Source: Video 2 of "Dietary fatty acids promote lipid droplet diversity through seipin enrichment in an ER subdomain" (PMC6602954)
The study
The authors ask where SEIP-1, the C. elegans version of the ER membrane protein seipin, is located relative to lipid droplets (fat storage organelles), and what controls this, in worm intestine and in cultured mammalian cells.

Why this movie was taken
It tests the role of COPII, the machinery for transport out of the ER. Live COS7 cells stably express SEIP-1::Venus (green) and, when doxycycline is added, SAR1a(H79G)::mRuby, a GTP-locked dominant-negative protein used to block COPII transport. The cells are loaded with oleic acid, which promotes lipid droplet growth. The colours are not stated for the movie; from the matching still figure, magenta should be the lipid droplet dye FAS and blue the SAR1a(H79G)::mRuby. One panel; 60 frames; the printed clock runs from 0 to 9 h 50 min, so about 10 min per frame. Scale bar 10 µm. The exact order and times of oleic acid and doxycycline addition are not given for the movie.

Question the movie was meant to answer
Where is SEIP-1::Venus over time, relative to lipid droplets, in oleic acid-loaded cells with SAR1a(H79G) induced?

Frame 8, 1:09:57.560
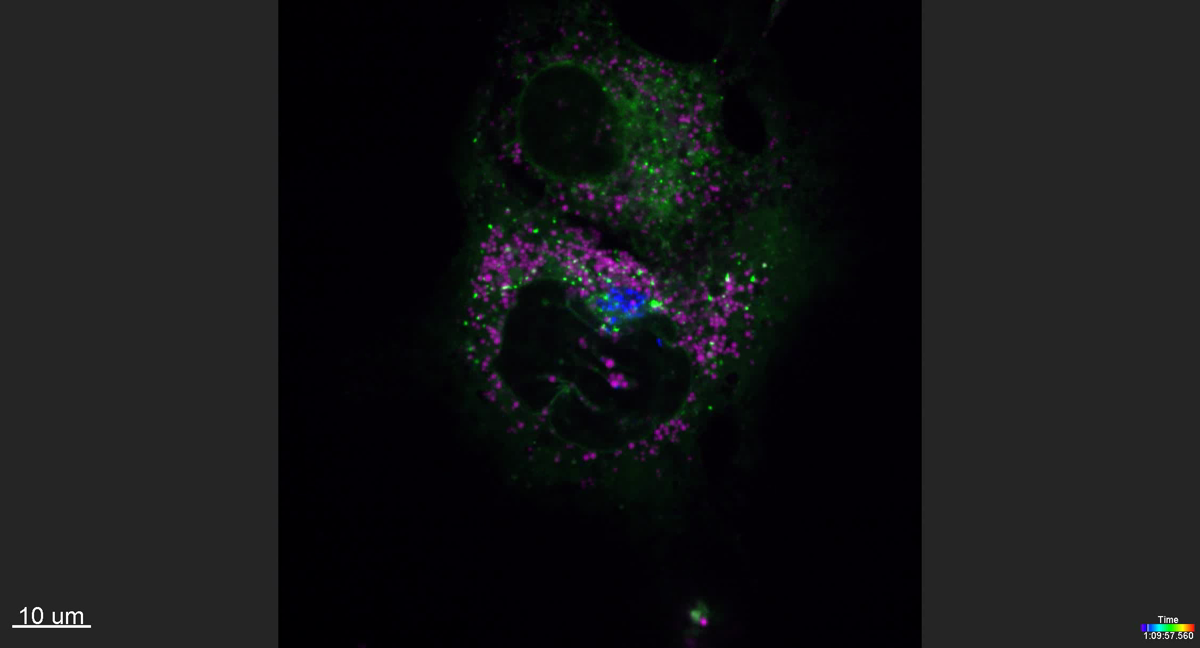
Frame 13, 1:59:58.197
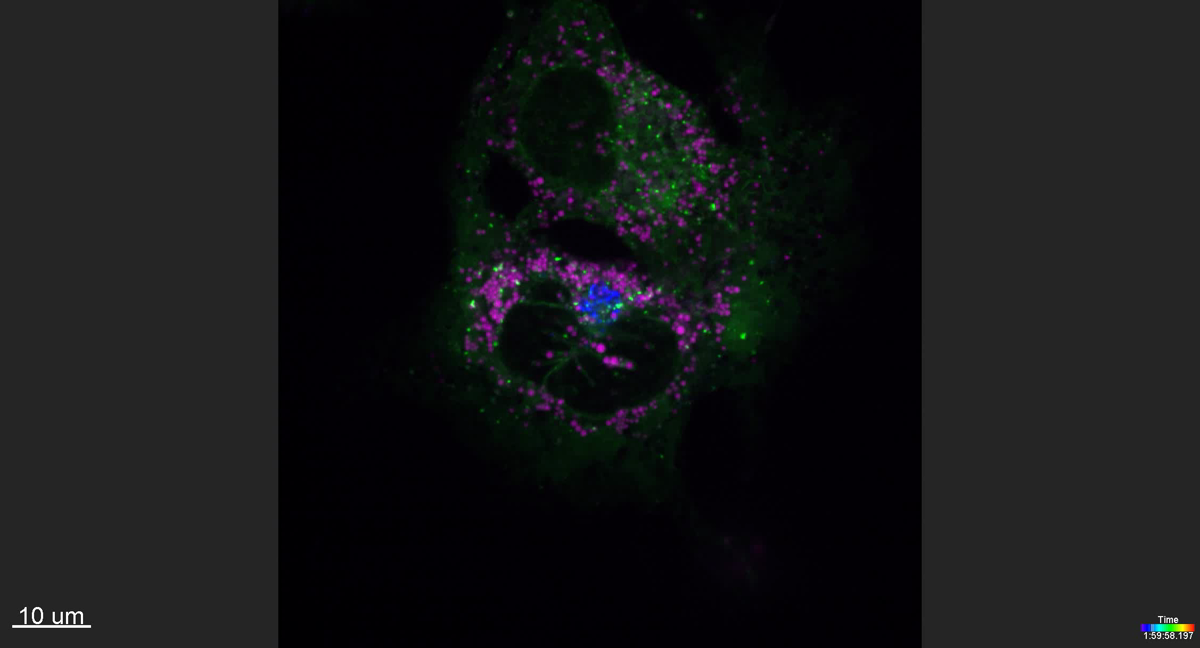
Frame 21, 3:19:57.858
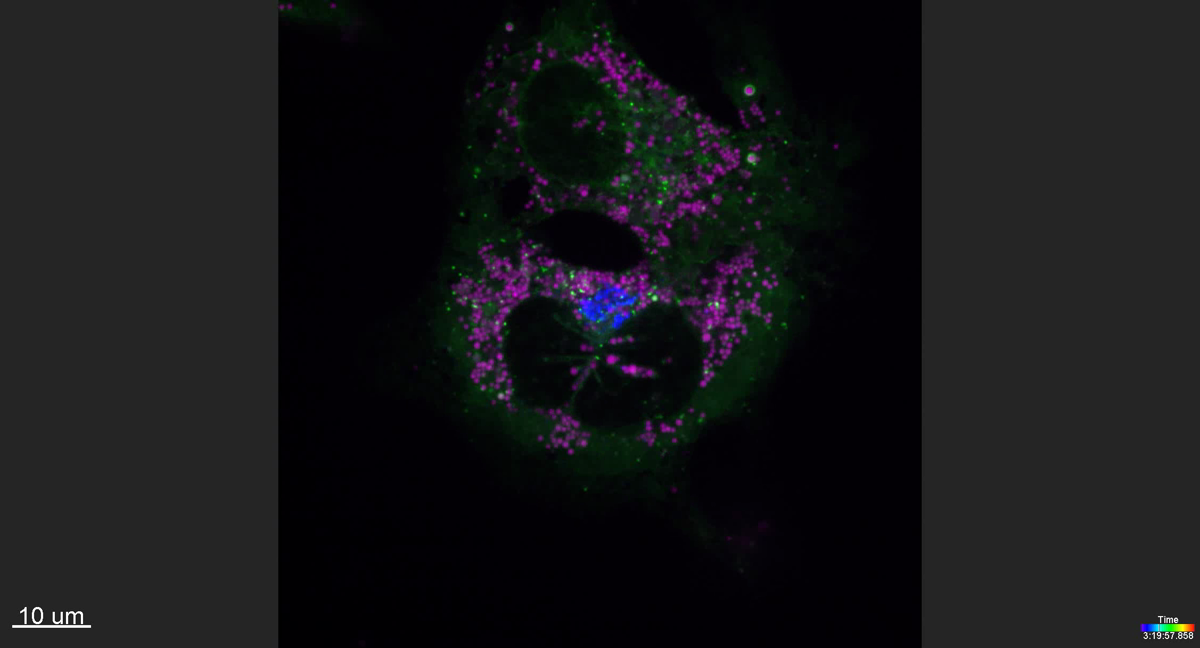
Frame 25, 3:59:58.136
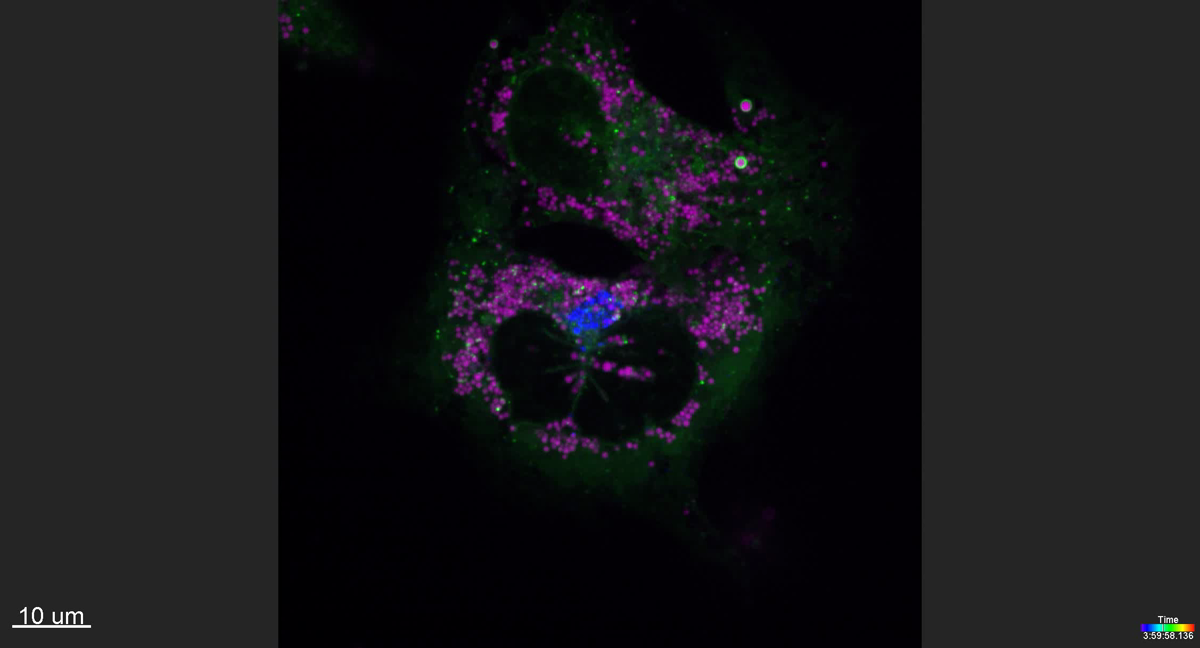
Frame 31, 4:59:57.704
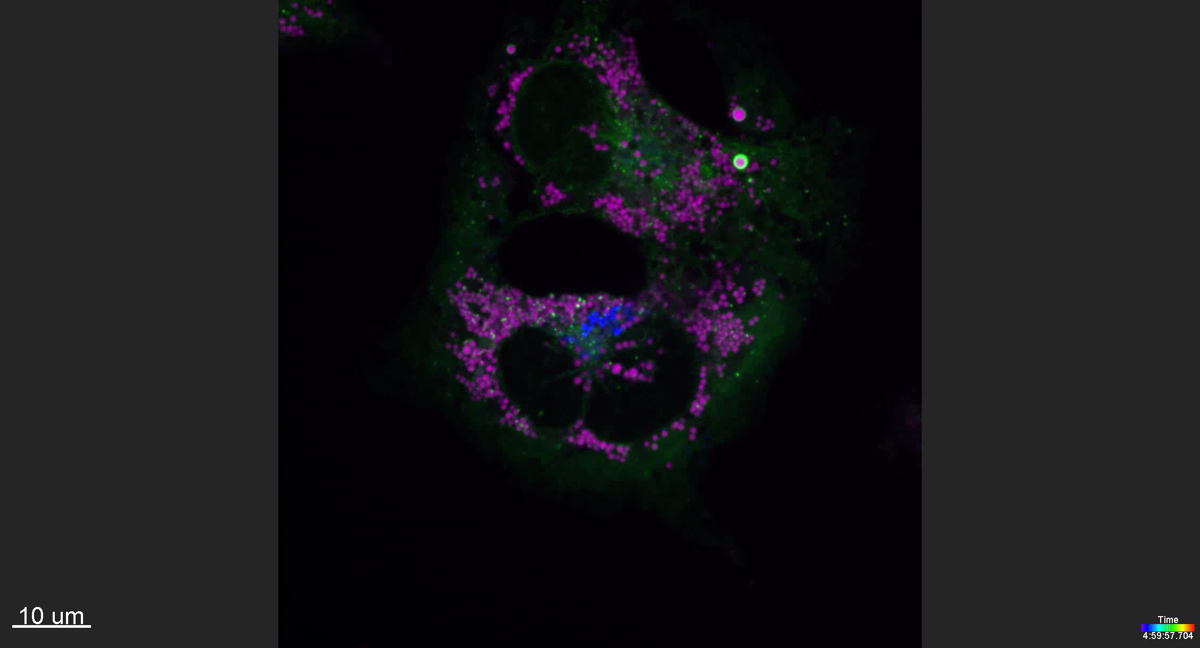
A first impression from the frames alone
Nuclear folds radiate like spokes from the mutant cluster and carry rows of lipid droplets. Seen: faint SEIP-1-marked lines radiate from the cleft into the nucleus. FAS-labelled droplets, some larger than those in the cytoplasm, line up along or beside them and grow from a small group into several rows. Inference: the juxtanuclear cluster probably sits near the centrosome, where microtubule forces can crease the envelope. ER-derived droplets could form or be trapped in those creases, or bud from the inner nuclear membrane. The folds are faint near time zero, so they may predate strong mutant effects.

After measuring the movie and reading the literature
Fat droplets line up in nuclear folds
In one fat-fed cell making a transport-blocking protein, folds creasing the nucleus come together in a spoke pattern over about two hours and fat droplets sit in rows along some of them; a neighbouring cell also has short rows of droplets inside its nuclear outline before its own blocker signal rises, so strong blocking is probably not needed for the rows.

The tests that would settle this cannot be run here: there is one focal plane, no lamin, inner-membrane or centrosome marker, no drug test and no uninduced cell. What follows separates what is seen from what is inferred, in two cells of one movie.

Seen: in the high-expressing cell, SEIP-1-marked lines cross the nucleus and, from about frame 13, meet at a hub; droplets sit in rows along some of them for hours. Around a hand-placed hub, spoke density beat the 95th percentile of decoy centres in 8 of 12 frames, failing at 6, 8, 14 and 25. An automatic hub search failed. Droplets within the outline rose unevenly from 6 to 16-18, and 61 of 117 nearest pairs were radial against one third by chance, with wide variation between frames.

The first reader needs three corrections. The hub did not begin at the SAR1 cluster: it was 12-14 um away at frames 4-8 and about 6 um away by frame 13. Shifting focus through slanted sheets could contribute. Inside droplets were not larger than outside ones. Partial folds and a few droplets were present at the start, when oleic acid was added according to the legend; doxycycline had already been given, so the folds precede the fat load but not necessarily the mutant.

The neighbour helps most. Short droplet rows lie inside its nuclear outline at frames 13-20 while its mutant-channel level is flat at 9-11, against 75-146 in the main cell; that level climbs only later, to 51. It never shows the spoke hub. So rows occur in 2 of 2 cells and the hub in 1 of 2. Strong mutant expression is probably unnecessary for rows, though the neighbour is low-expressing rather than uninduced.

Inferred: cytoplasmic droplets collecting in type II folds or grooves. A row opening to a cytoplasm-like wedge at frames 27-29 fits, as do paired green shoulders in 6 of 9 row profiles; the other 3 show one peak and do not fit. Inner-membrane droplets, grooves above or below the nucleus, and two pressed nuclei for the long septum stay open. Centrosome pulling is untested.

The paper prints stills of this movie in Supplementary Fig. 7d without remarking on the folds. Droplets with type II folds and droplet-filled nuclear tunnels are already shown by volume EM (PMC12084420). What remains new is the live convergence and row filling, in one cell.

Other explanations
1. Droplets in shallow grooves above or below the nucleus: about 20%, overlapping with the best explanation. For: single plane; frame 1 looks basal. Against: folds and droplets stay sharp with the equatorial rim for about 9 h. Untested without z.
2. True nuclear droplets from the inner nuclear membrane or type I lumen: about 12%. For: oleic acid raises nuclear droplets in hepatoma lines, and U2OS also has them (PMC6349838); some row profiles have one green peak. Against: oleic acid/tunicamycin gave no rise in that paper's non-hepatic lines; the neighbour's row opens to cytoplasm-like signal.
3. Centrosome/microtubule forces set the hub: about 30% as cause of the shape (compatible with the main reading). For: the late hub is beside the juxtanuclear cluster; dynein and microtubules lobe neutrophil nuclei. Against: hub starts 12-14 um away. Untested.
4. SAR1a(H79G) causes the spoke pattern: about 15% (rows: about 5%). For: hub only in the high expresser (1 of 2 cells), after 12 h doxycycline. Against: one cell; as the neighbour's mutant level rose to 51, near the main cell's 56 at frame 60, no spoke hub was seen in it.
5. Two apposed nuclei explain the long septum: about 20% for the septum alone. For: hub-to-rim line; Fig. 7a mutant cell carries two nuclear asterisks. Against: other spokes unexplained; lobes look joined at frames 6-8.
6. Display/compression artefact: under 3%; features persist and rotate with the nucleus.

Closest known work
Nearest: PMC12084420 (EMBO J 2025; opened): volume EM shows cytoplasm-facing nuclear-envelope droplets with type II invaginations, sheets crossing the nucleus and droplet-filled tunnels; invaginations also in non-loaded macrophages. Same: droplets in envelope folds. Left as new: live time course, several folds meeting at one hub, rows along radial folds, in one COS7 cell.
PMC6349838 (opened): defines nucleoplasmic, type I lumenal and type II cytoplasmic droplets in the nuclear area.
PMC10133345 (opened): cytoplasmic droplets in nucleoplasmic reticulum in human liver.
PMC3849021 (opened): 60 of 466 droplet-containing hepatocytes (13%) had a nucleus deformed by, or partly surrounding, a droplet.
PMC10120019 (opened): oleate droplets indent hepatocyte nuclei.
PMC8019731 (opened): microtubule/dynein-dependent nuclear lobing, no droplets.
PMC6371920, PMC7663086 (not opened; abstracts): seipin and nuclear droplets.

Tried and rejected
Automatic mask, ridge detection and hub search: missed plain spokes and often scored no better than shuffled directions, so it fails its positive control. Ring profiles on isolated cytoplasmic droplets and blue inside folds: no numbers returned, none claimed. Frame-to-frame differences 3.7-5.7, no duplicates or splices. Searches for SAR1/COPII block with nuclear folds and for centrosome-driven interphase folds: no direct match.

